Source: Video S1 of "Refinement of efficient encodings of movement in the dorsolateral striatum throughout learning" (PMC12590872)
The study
The authors use two-photon calcium imaging through an implanted GRIN lens to follow striatal spiny projection neurons in head-fixed mice running at will on a wheel, in daily sessions of about 20 min for 8 days.

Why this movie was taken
It illustrates the longitudinal imaging method. Neurons express a Cre-dependent GCaMP6 (6s in the main text, 6f in the methods; brighter when calcium rises) in Drd1a-Cre mice (direct pathway) or Adora2a-Cre mice (indirect pathway); which line is shown is not stated. Left panel is labelled Day 1, right panel Day 8. Early frames show grey fluorescence with cell outlines, blue for Day 1 and red for Day 8; the last frames show filled cell maps in yellow, blue and red. The paper gives no colour key. Original imaging was about 25 Hz over a 250 × 250 µm field; playback speed is not stated and no scale bar or clock is visible in the frames seen.

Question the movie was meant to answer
How do the imaged field and the cells detected in it compare between the two days?

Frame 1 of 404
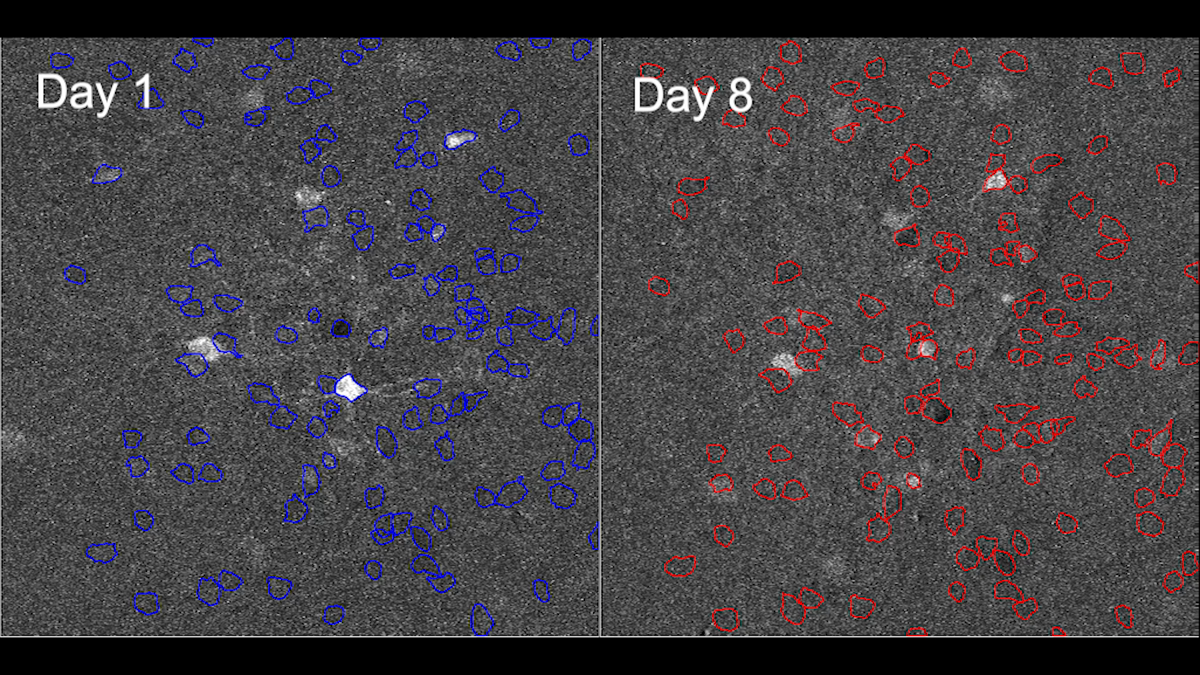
Spiny projection neurons, the main output cells of the dorsolateral striatum, make up this field; they carry GCaMP6 in either the direct or the indirect pathway. These neurons are known to rest hyperpolarized, held there by inward-rectifying potassium current, and to fire mainly when many cortical and thalamic inputs converge. Spiking then admits calcium, which GCaMP6 reports more slowly than the spikes themselves. The experiment asks whether the same neurons can be found after eight days of wheel sessions.

At this instant the population is mostly quiet: on each day only a few of the roughly hundred outlined cells shine. One Day 1 neuron has high calcium throughout its soma, and a thin process, probably a dendrite, shines beside it. Diffuse glowing cells without outlines probably lie out of focus.

The tissue already looks like the same patch, because the constellation of outlines recurs on Day 8 with a small shift. By that match, the brightest Day 1 neuron appears dark on Day 8, while a dark Day 1 neighbour appears bright. Dark somata probably reflect background subtraction, with signal below a reference level, rather than dead cells. These are moments from separate sessions, so such swaps show momentary activity, not lasting change.

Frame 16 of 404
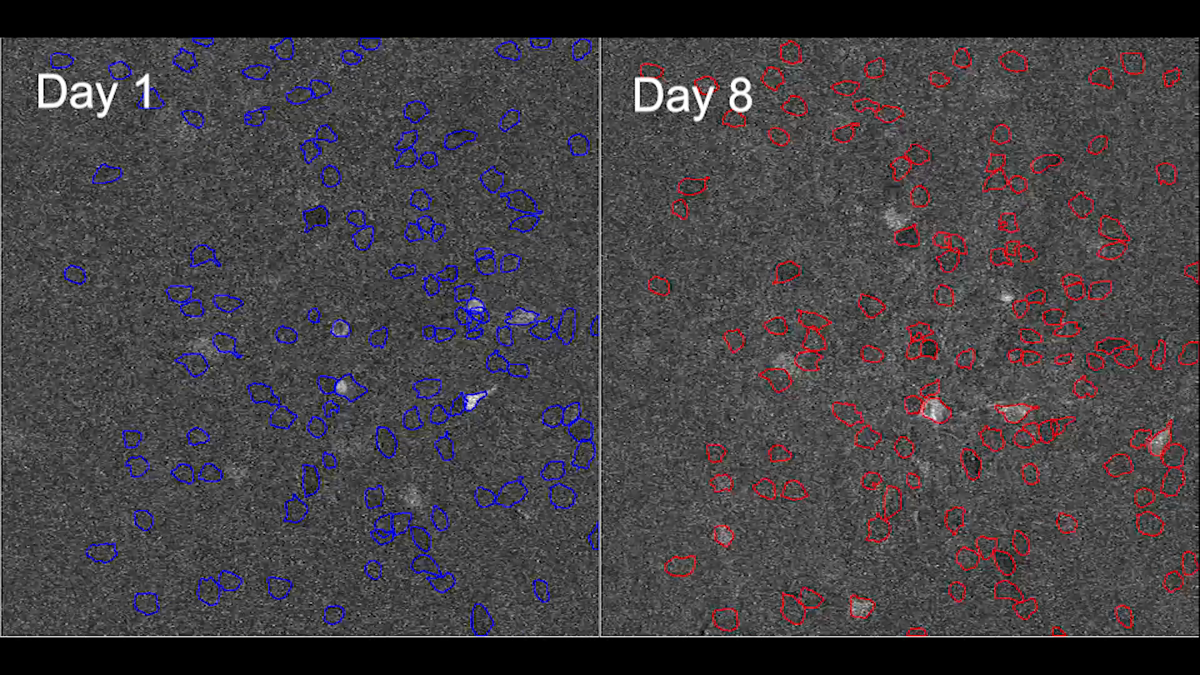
The spiny neurons take turns firing, in brief bursts spread across a mostly quiet population. On Day 1 the brightest neuron stays high, then dims gradually, probably as firing stops and calcium is pumped out, while others light and fade within a few frames. GCaMP6 decays too slowly for that at 25 Hz, so playback is probably accelerated.

On Day 8, two neighbours flare early, along with long thin processes, probably dendrites filled by calcium entering during strong spiking or dendritic depolarization. The lower one is the matched counterpart of the bright Day 1 neuron: it brightens from dark, fades, goes dark again and is bright now. Its process runs the same way as the Day 1 process, strengthening the match. The upper one, bright at first, is now dark.

The dark Day 1 soma also lights intermittently, so it is alive, supporting the background-subtraction reading.

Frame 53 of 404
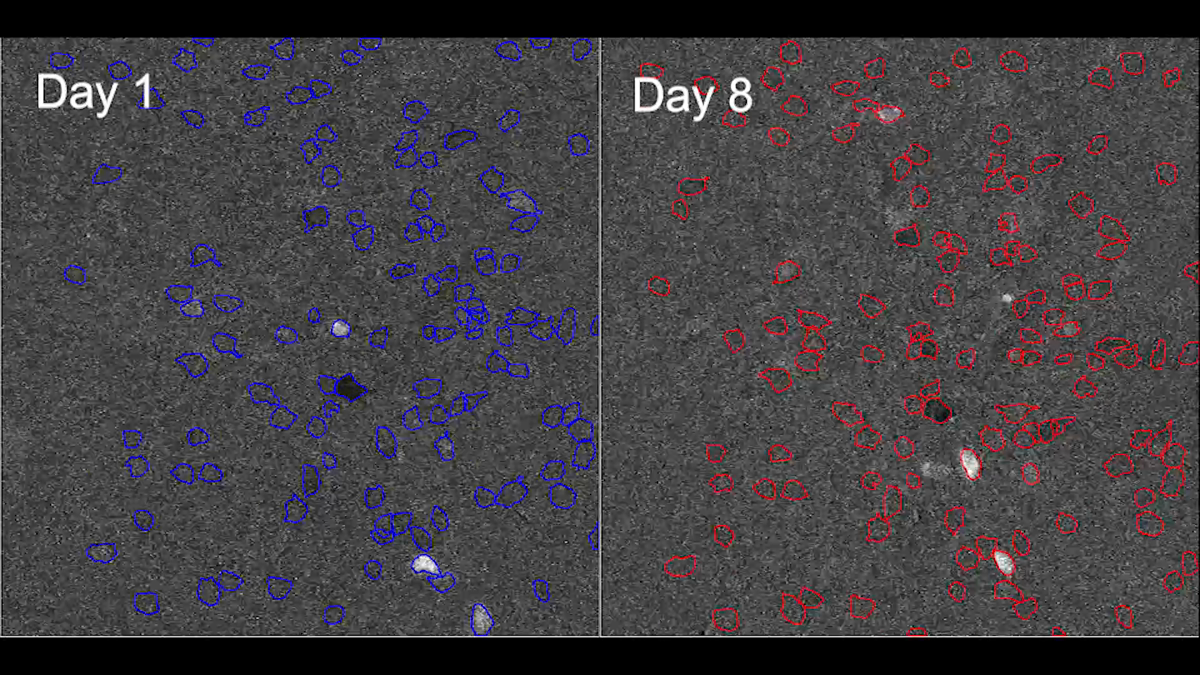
Activity passes to different spiny neurons, with no population-wide surge. On Day 1, the central neuron goes dark and stays so, while a neuron near the field's lower edge switches on and holds high calcium for about twenty frames, suggesting sustained firing or repeated bursts. Its positional match on Day 8 does the same, climbing over about ten frames before fading. The sessions are unsynchronized, but this shared, unusually slow time course supports re-identification.

The Day 8 central neuron flares again with its rightward dendrites, then falls silent. The small round Day 1 neuron fires several separate bursts, each lighting much the same radial branches, almost certainly its dendrites. These fade before the soma, probably because thin branches, with more membrane per volume, clear calcium faster.

Near the end, two lower Day 8 neurons that had been dark light in the same step, with bright processes while their somata are still filling, and become the brightest cells. This sharpens the background-subtraction reading: if a cell's average is subtracted, frequently active neurons look darkest when silent. Their matched Day 1 cells are quiet here.

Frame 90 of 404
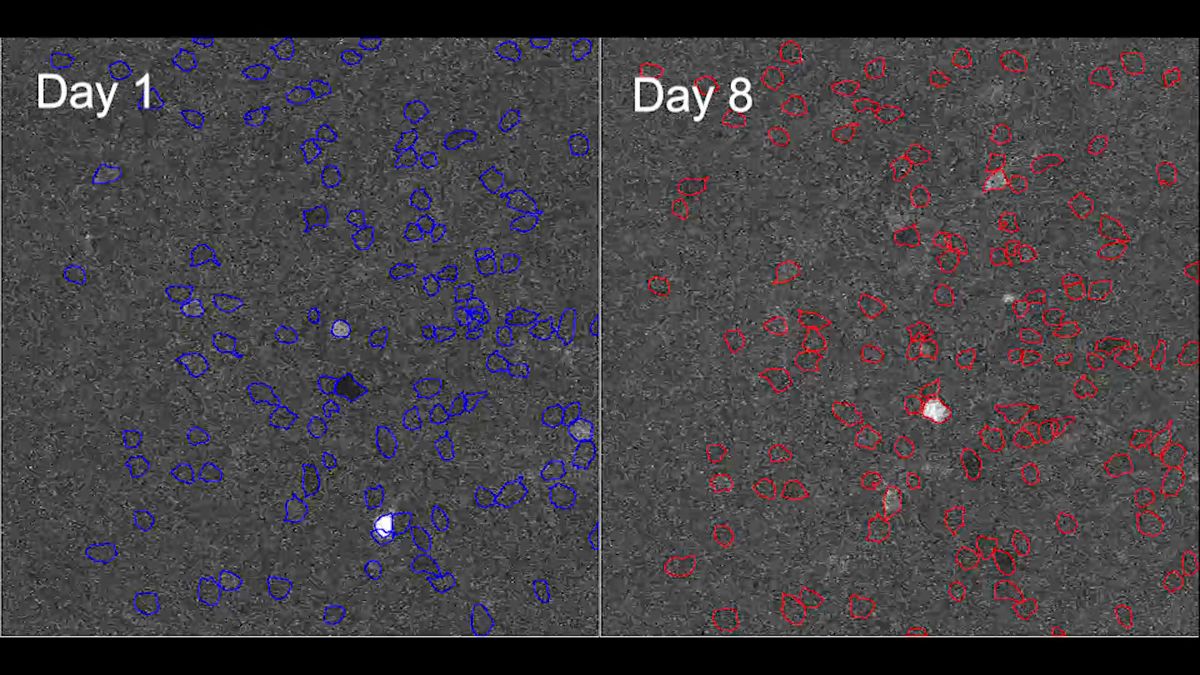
The strongest event is on Day 8, where the central neuron and its upper neighbour fire in overlapping bursts. Each has already fired alone: the neighbour early in the interval, then the central cell, with part of its arbor. After a dark spell the central cell fills its soma and branched dendrites, several scattered neurons light with it, and the neighbour follows two or three steps later. Such spread suggests a strong burst, with back-propagating spikes or dendritic depolarization opening calcium channels along the branches. The dendrites and the neighbour then fade while the central soma stays bright. The solo bursts and the lag make a common input to this pair only a weak guess, and a process crossing between them could mix their signals.

On Day 1 the sustained lower neuron switches off and the central neuron stays dark. The upper neuron and the central cell's small left neighbour fire together with long dendrites, and two steps later about ten scattered neurons are lit at once, more simultaneous starts than independent timing would usually give. Shared cortical or thalamic drive, perhaps around a movement, could recruit such a group. Later another lower neuron lights abruptly.

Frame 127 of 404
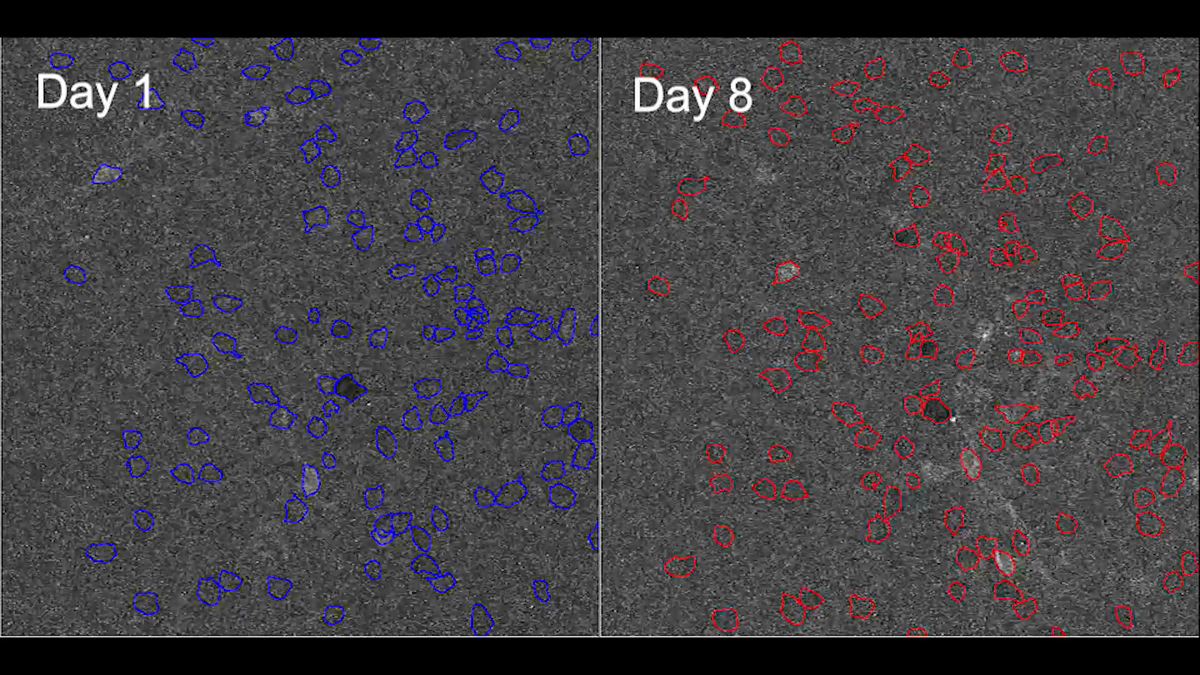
The central Day 1 spiny neuron, dark since early on, ends its silence. Its dendrites light while the soma is still dim, the soma then fills over several steps, and it outlasts the branches before going dark again. The same order could arise if thin branches both fill and clear calcium faster than a large soma, although local dendritic depolarization is possible. A neuron to its left and several on the far side brighten during the burst, but this group is no larger than chance overlap would allow. Its silence was therefore a pause, as on Day 8.

Later on Day 1 the upper neuron and the central cell's left neighbour fire together again, both with long dendrites, a repeat of their earlier joint burst that makes shared input more likely.

On Day 8, the central neuron dims, then fires once more with its rightward branch, just before an upper-left neuron lights a wide arbor, and afterwards stays dark. At the end, the two lower neurons that flared together earlier light again in the same step, with branching processes around and between them. This repeat also favours shared input, though overlapping dendrites could mix some signal.

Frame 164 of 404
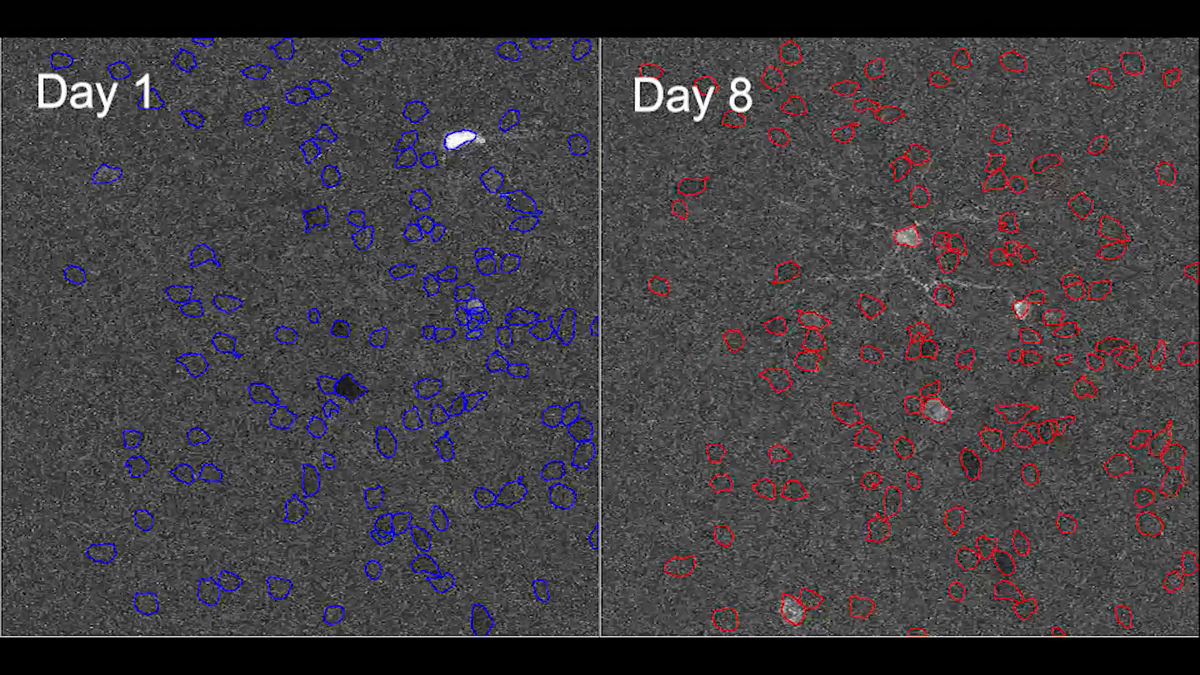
Calcium transients keep passing between spiny neurons, and two positions in the tissue show strong activity on both days. The small round Day 1 neuron fires three separate bursts, each with the same radial dendrites and the last the strongest, then drains below background; its Day 8 match fires once with similar thin dendrites. The upper Day 1 neuron also fires repeatedly, the last burst staying bright for several steps. Its Day 8 match fires short bursts separated by drops in calcium, the later ones lighting a radial arbor typical of spiny neurons. The sessions are unsynchronized, so the similar timing is chance, but the shared positions support re-identification.

On Day 8 the central neuron fires just before its round neighbour. Later it fires without it, lighting its own arbor with a long rightward branch that leaves the soma directly, and is already fading when the upper neuron fires. The central Day 1 neuron appears silent throughout, while an elongated upper neuron stays bright as its dendrites fade.

Beside the round Day 1 neuron, an unoutlined body with two processes lights briefly. Day 8 has an outlined cell at the corresponding place, so this neuron was probably present but undetected on Day 1.

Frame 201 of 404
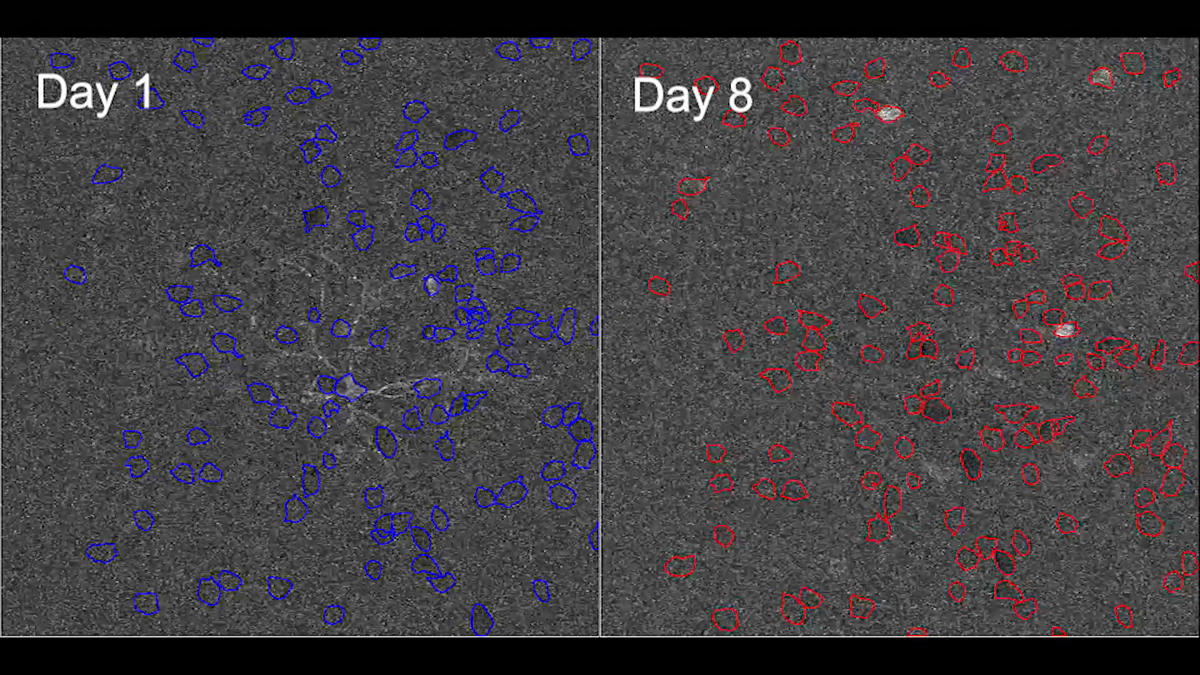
The central Day 1 spiny neuron ends a long silence by loading calcium across almost its whole visible dendritic arbor, while its soma is only modestly bright. This repeats the dendrite-first order of its earlier burst, probably because thin branches, with more membrane per volume, fill faster. Average subtraction may also mute the soma, and local dendritic depolarization is possible. Its long rightward branch resembles one lit on the central Day 8 neuron early in this interval, leaving that soma while it is bright, which strengthens their match beyond soma position.

Before this, the elongated Day 1 neuron fades progressively. The upper neuron, the central cell's left neighbour and a further left neuron then light in one step with long dendrites, again recruiting the pair seen together earlier; the upper neuron and left neighbour repeat this some steps later. The round Day 1 neuron flares briefly between and after these events, with beaded dendrites. The central soma stays dark as all these processes pass it, a reminder that crossing dendrites can mix signals.

On Day 8, the round neuron fires with its dendrites, then the central one; the upper neuron fires twice more, the second time with its arbor, and other cells take over.

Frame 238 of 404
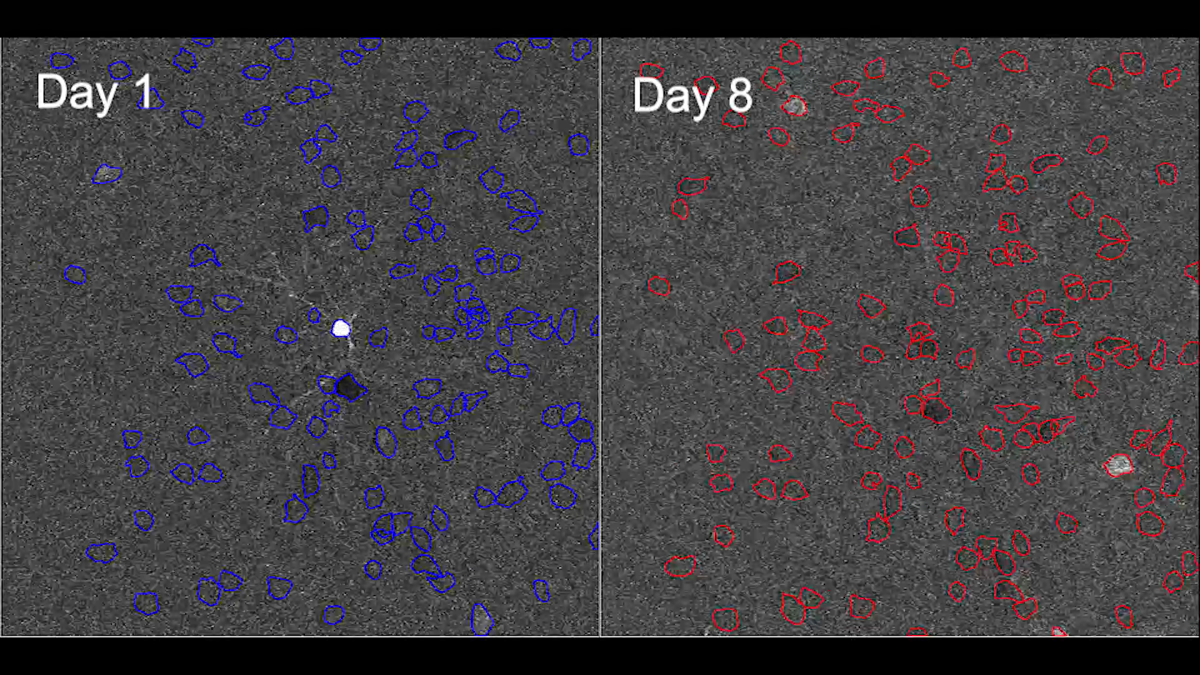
A matched pair of lower neurons fires together on both days. On each day, dendrites and surrounding processes light while the two somata are only modestly bright; the somata then fill over several steps and fade together over a similar course, as the branches fade. The somata lie about 40 µm apart, so contamination between them is unlikely, and this is the Day 8 pair that twice fired together earlier. Neither cell has fired without the other, so input shared by the two, and persisting across days, is a good guess.

The central Day 1 neuron follows the same dendrite-to-soma order: its soma fills as the arbor dims, supporting faster filling and clearance in thin branches. Near its end the upper neuron, the left neighbour and a further left cell light together again. The central cell then falls below its average. Its Day 8 match lights a similar rightward branch that leaves the bright soma directly, while the round cell beside it has faded.

The round Day 1 neuron fires a series of separate bursts, several with its branches lit, so its prolonged brightness reflects repeated firing rather than slow decay.

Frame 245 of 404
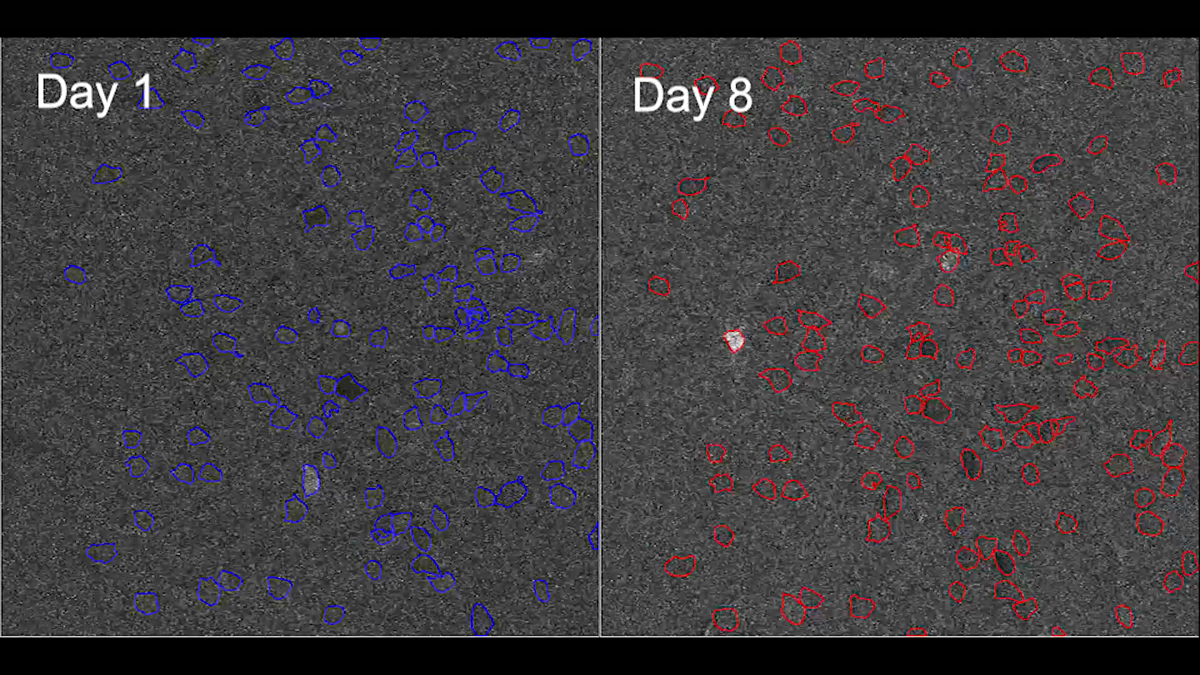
Two spiny neurons fire strong, separate bursts that rise within a step and drain more slowly, as expected for GCaMP6. On Day 1, an elongated neuron below the central cell, dark since a weaker burst in the previous interval, abruptly fills its soma and a wide arbor. Its fine lower branches fade first, the thicker upward trunk lingers, and the soma outlasts both. This graded loss within one cell is the clearest support yet for faster clearance in thinner branches, although dye depth and focus could contribute.

The trunk climbs past the central Day 1 soma, which stays below its average, so lit processes around a soma cannot be assigned to it by position alone.

The round Day 1 neuron loses its branches, then its soma declines steadily with no new flare, suggesting firing has stopped.

On Day 8, the central neuron briefly lights its rightward branches again; they meet the bright soma while the round cell above is dark, so they very probably belong to it. They vanish first and the soma follows. Other neurons then take short turns, ending with a bright one near the left edge.

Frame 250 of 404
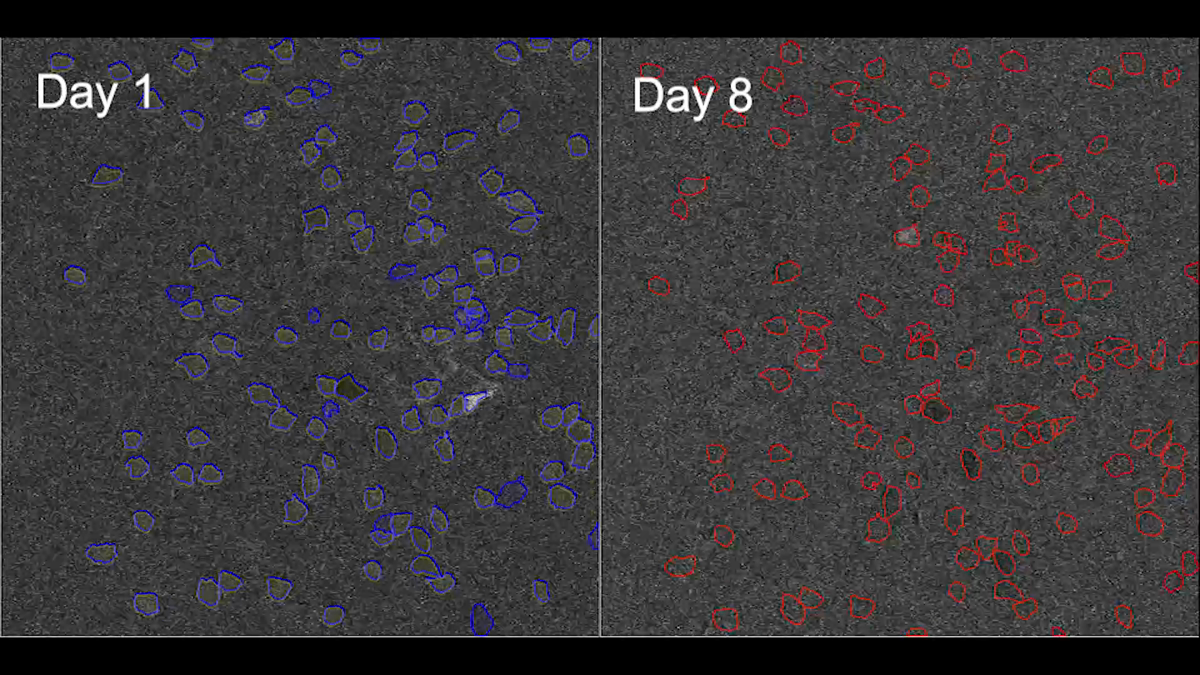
The spiny neurons keep trading short bursts, and the central neuron stays below its average on both days. The Day 8 cell near the left edge loses nearly all its calcium signal in one step, while a neuron pressed against the left side of the round one flares and clears, then rises weakly once more; the round soma itself stays dark, so touching cells can be told apart here. Two or three scattered cells then light and fade, and the upper neuron brightens, dims and rises weakly again, probably a second burst.

On Day 1, several distant neurons brighten together. Most drop out at once, but one near the far edge fades over several steps, perhaps because it fired longer. After a quiet moment, a triangular neuron to the right of the central cell abruptly fills its soma and nearby processes, probably its dendrites. Such a small, scattered group could share input or coincide by chance.

The Day 1 outlines are also gaining a uniform faint fill, probably the cell map blending in, so the loss of darkness in silent somata there should not be read as rising calcium.

